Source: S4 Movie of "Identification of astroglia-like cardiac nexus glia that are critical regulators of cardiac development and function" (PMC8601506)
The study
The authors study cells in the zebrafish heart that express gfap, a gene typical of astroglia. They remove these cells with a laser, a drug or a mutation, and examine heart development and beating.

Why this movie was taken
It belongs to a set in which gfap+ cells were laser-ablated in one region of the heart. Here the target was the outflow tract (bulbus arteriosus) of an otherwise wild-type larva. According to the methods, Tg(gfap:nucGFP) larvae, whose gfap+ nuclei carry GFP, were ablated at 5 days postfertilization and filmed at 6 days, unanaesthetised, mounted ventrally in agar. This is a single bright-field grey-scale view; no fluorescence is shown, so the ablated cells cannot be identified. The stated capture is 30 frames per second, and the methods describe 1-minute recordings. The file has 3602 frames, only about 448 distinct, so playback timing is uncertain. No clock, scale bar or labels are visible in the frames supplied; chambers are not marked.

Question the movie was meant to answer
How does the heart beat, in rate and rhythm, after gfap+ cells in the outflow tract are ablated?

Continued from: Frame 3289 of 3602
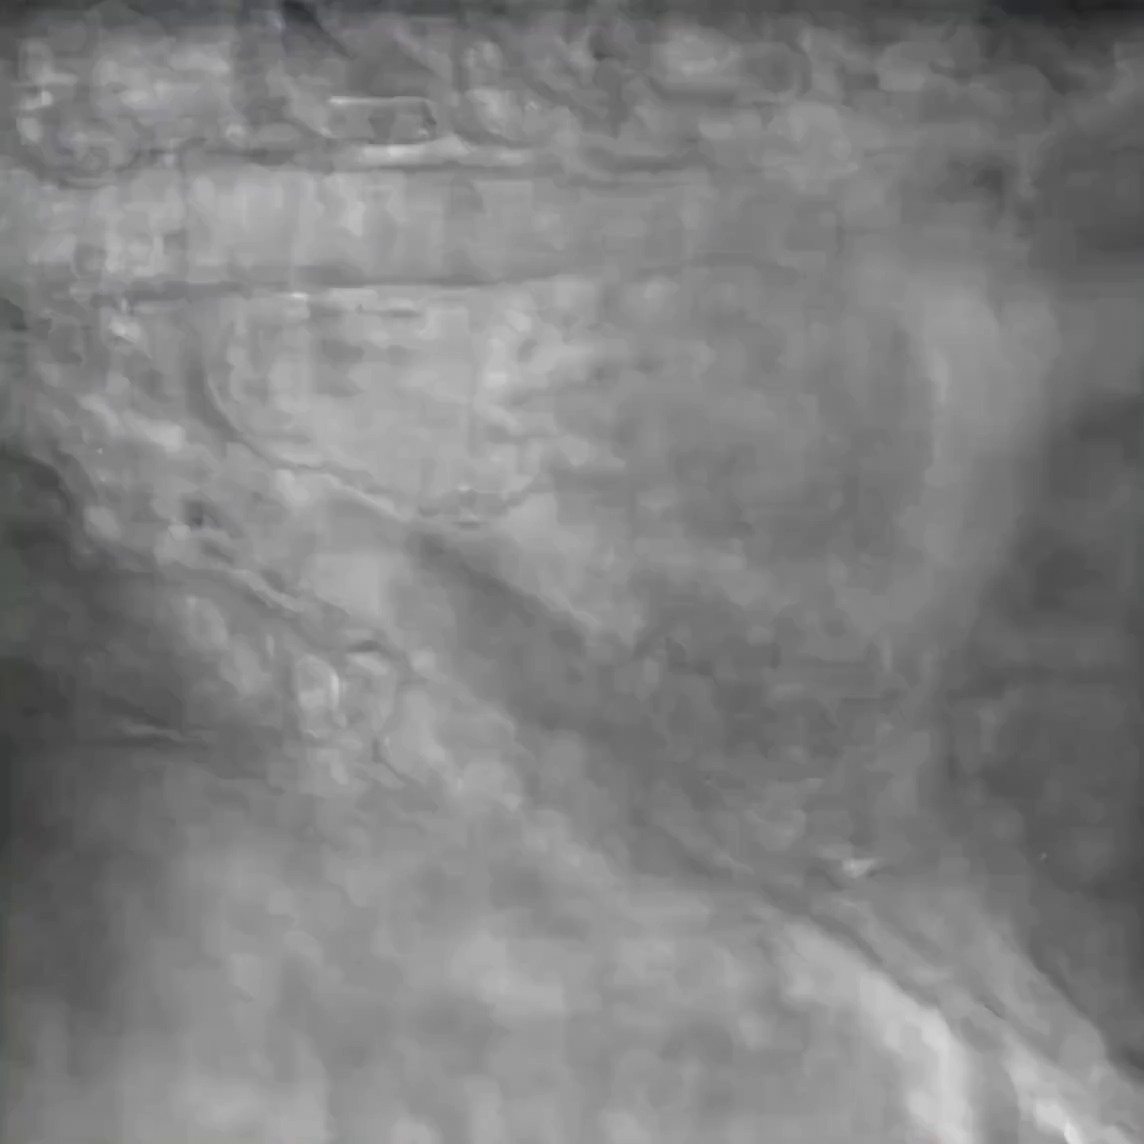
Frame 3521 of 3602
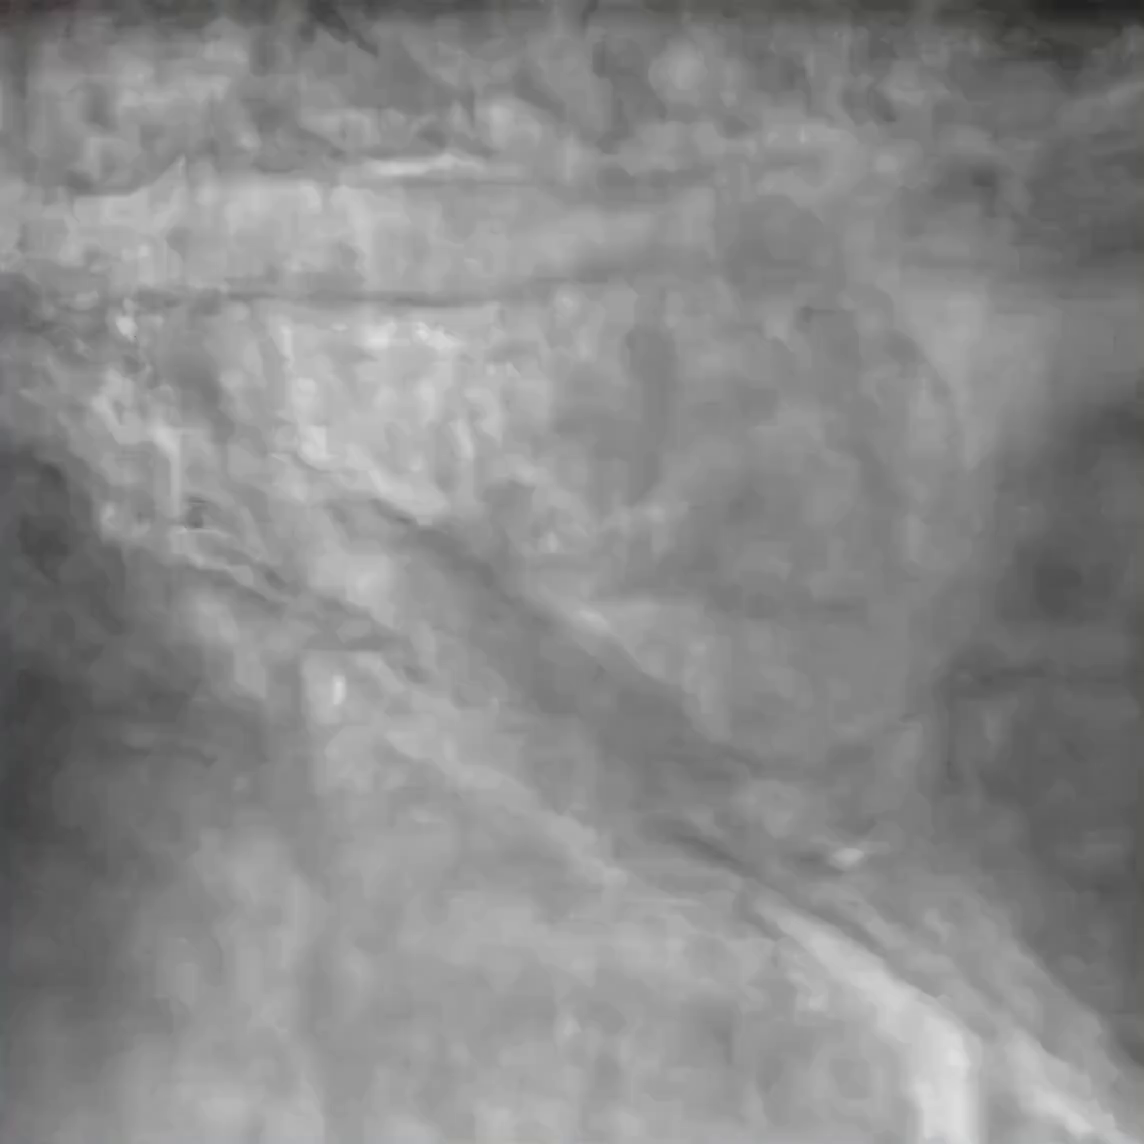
The heart relaxes from the late ejection of the last note and beats eleven or twelve times as the recording nears its end. The ventricle first rounds up to a thin arched outline near the pericardium beside a compact bulbus. The bulbus then smooths and lengthens while the ventricular wall draws in and the atrium darkens, and the cycle repeats. Filling views late in this stretch show a wedge-like bulbus, a pale yolk-side border and a broad ventricle. Emptied ventricles with dark atria fall between them, so they belong to different beats and not to one long diastole.

The streaks near the ventricle's outflow are strongest when the ventricle is contracted and fade as it fills. That suits trabeculae bunching together during contraction, although narrow blood channels between them would look similar.

The yolk folds blur and the body-wall texture changes in many of these views, probably from repeated larval movement, without disturbing the beat. Pumping continues at close to 2.95 beats per second with no arrest and no missing contraction a day after ablation.

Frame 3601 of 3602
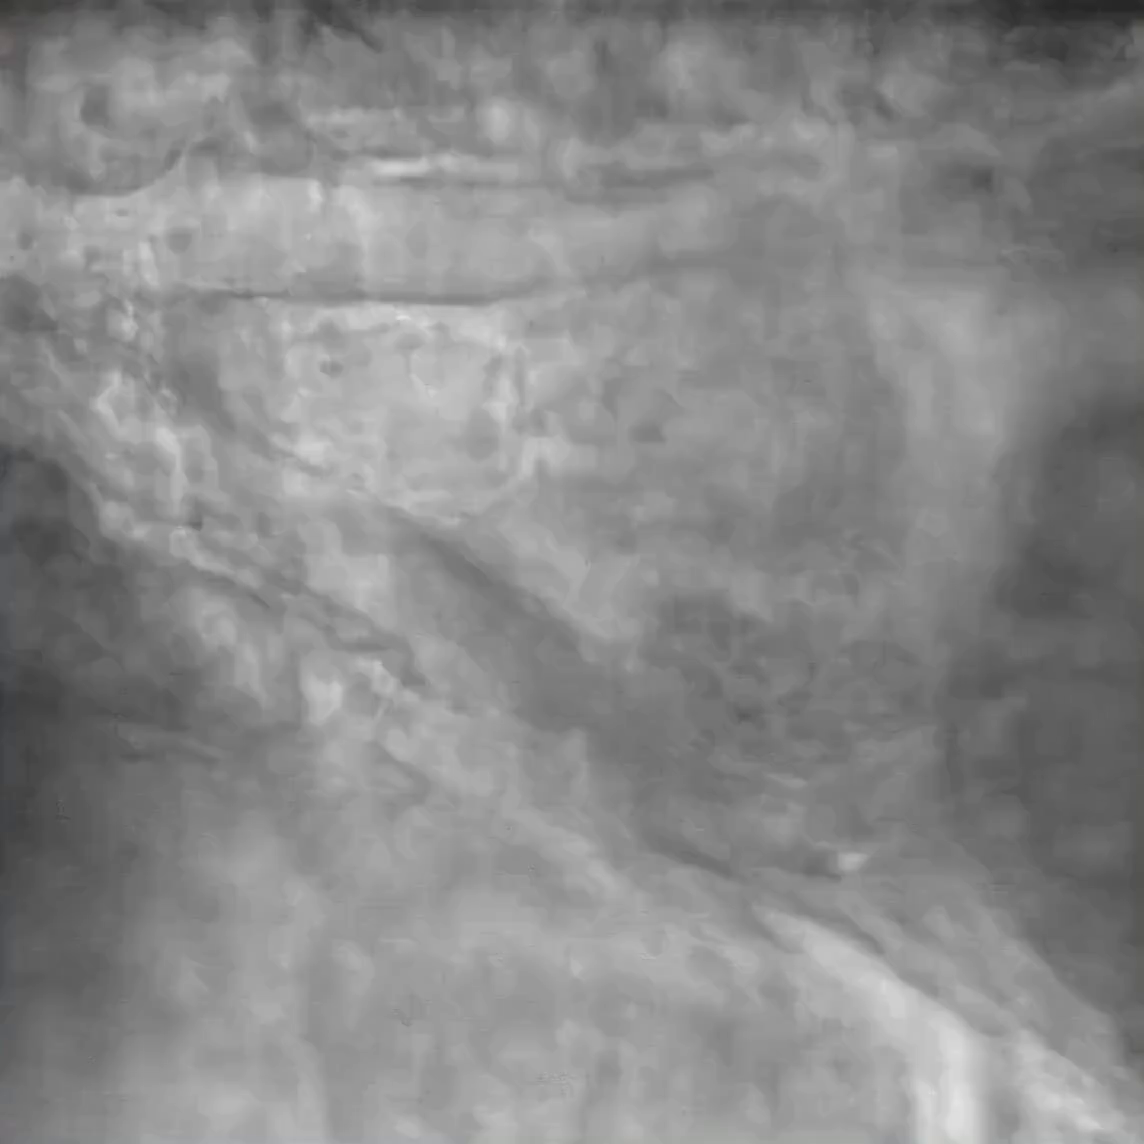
The heart is still pumping vigorously at the end of the recording. The ventricle starts full, then draws its outer wall in behind a wide pale gap while the atrial tissue darkens. It alternates between filling and ejection about four times in this last second or so. It ends in ejection, with the probable bulbus a round-ended sac and the atrium dark and mottled as venous blood probably refills it.

The spacing of these contractions remains about a third of a second if the file spans one minute, so the rate has neither slowed nor quickened by the end. Across the recording the beats keep to one steady period near 2.97 per second, about 178 per minute, and the slow drift in their timing stays within roughly a tenth of a beat. A pause of even a quarter of a beat would have shifted all later contractions, and none did.

A day after outflow-tract ablation, contraction, chamber coordination, bulbar recoil and regular rhythm persist. Whether the rate differs from that of unablated larvae cannot be told from one animal.

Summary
The heart pumps in series. The probable atrium fills a muscular ventricle, which ejects into the probable bulbus; the bulbus stretches and recoils, smoothing flow toward the gills. Chamber identities are inferred from position and reciprocal filling. If the file spans one minute, the ventricle is drawn in at 0 s and full at about 16 s (frame 977), when the bulbus is compact and the atrial region pale. By about 30 s (frame 1793) the bulbus has lengthened while the ventricular wall is still outward, probably early ejection. At 43 s (frame 2585) and 60 s (frame 3601) the ventricle has emptied behind a wide pale gap and the atrium looks dark, probably with returning blood. These views come from different beats: the cycle repeats about every third of a second, or nearly 180 times in the recording. When the beats are overlaid, ejection is gradual and refilling quick, with the atrium paling as the ventricle expands. That fits other work in which atrial contraction largely sets ventricular filling (PMC8771564). Contraction, chamber coordination and bulbar recoil therefore persist a day after ablation, with no arrest.

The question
The movie largely answers how this heart beats. Its rate is about 2.97 beats per second (178 per minute) if the file lasts a minute. A faster reading near 5.6 per second would fit the sampling equally well but exceeds reported zebrafish rates, which average about 3.3 per second in embryos at 28 °C (PMC7005164). The rhythm is regular: beat timing drifts by no more than about a tenth of a beat over the minute, and no pause or missing contraction is found. A few apparent stillnesses, the longest near half a second, are held images, because the body wall freezes too and later beats arrive on schedule; a contraction hidden inside one cannot be excluded. Small beat-to-beat differences, below about a tenth of a beat, could not be resolved. The study's unablated wild-type movie shows about 2.6 beats per second by the same measure, so there is no sign of slowing here, but single larvae cannot show an effect in either direction. There is no pre-ablation recording, and the loss of gfap+ cells is not visible.

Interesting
First, the bulbus distends while the outer ventricular wall is still outward (frame 1793), and this lag survives when beats are overlaid, at roughly 50 to 80 ms. The ventricle's yolk-side edge moves inward earlier than its outer wall, so contraction may begin there, or the wall may move partly out of view. I am fairly sure of the lag, less of its cause. High-speed imaging with calcium or voltage reporters would separate these, with unablated siblings showing whether it is normal.

Second, the bulbus-ventricle junction moves toward the ventricle in each ejection and back in filling. Shortening myocardium may pull the bulbus lengthwise, adding to stretch from blood. I am confident of the movement and moderately confident of the cause; tracking labelled bulbar smooth muscle and myocardium, with and without contraction, would test it.

Third, the body wall and yolk folds are displaced in about a third of views throughout (for example around frames 1937, 2153 and 2289), probably two to three times a second and with looser timing than the heartbeat. Jaw, gill or fin movement is a guess; in zebrafish larvae breathing movements are still irregular at this age (PMC9923008). The heartbeat keeps time through it, so movement does not visibly disturb the rhythm in this larva. Filming the head and heart together, with paralysis or autonomic blockers in ablated and control larvae, would show whether the two are ever coupled.

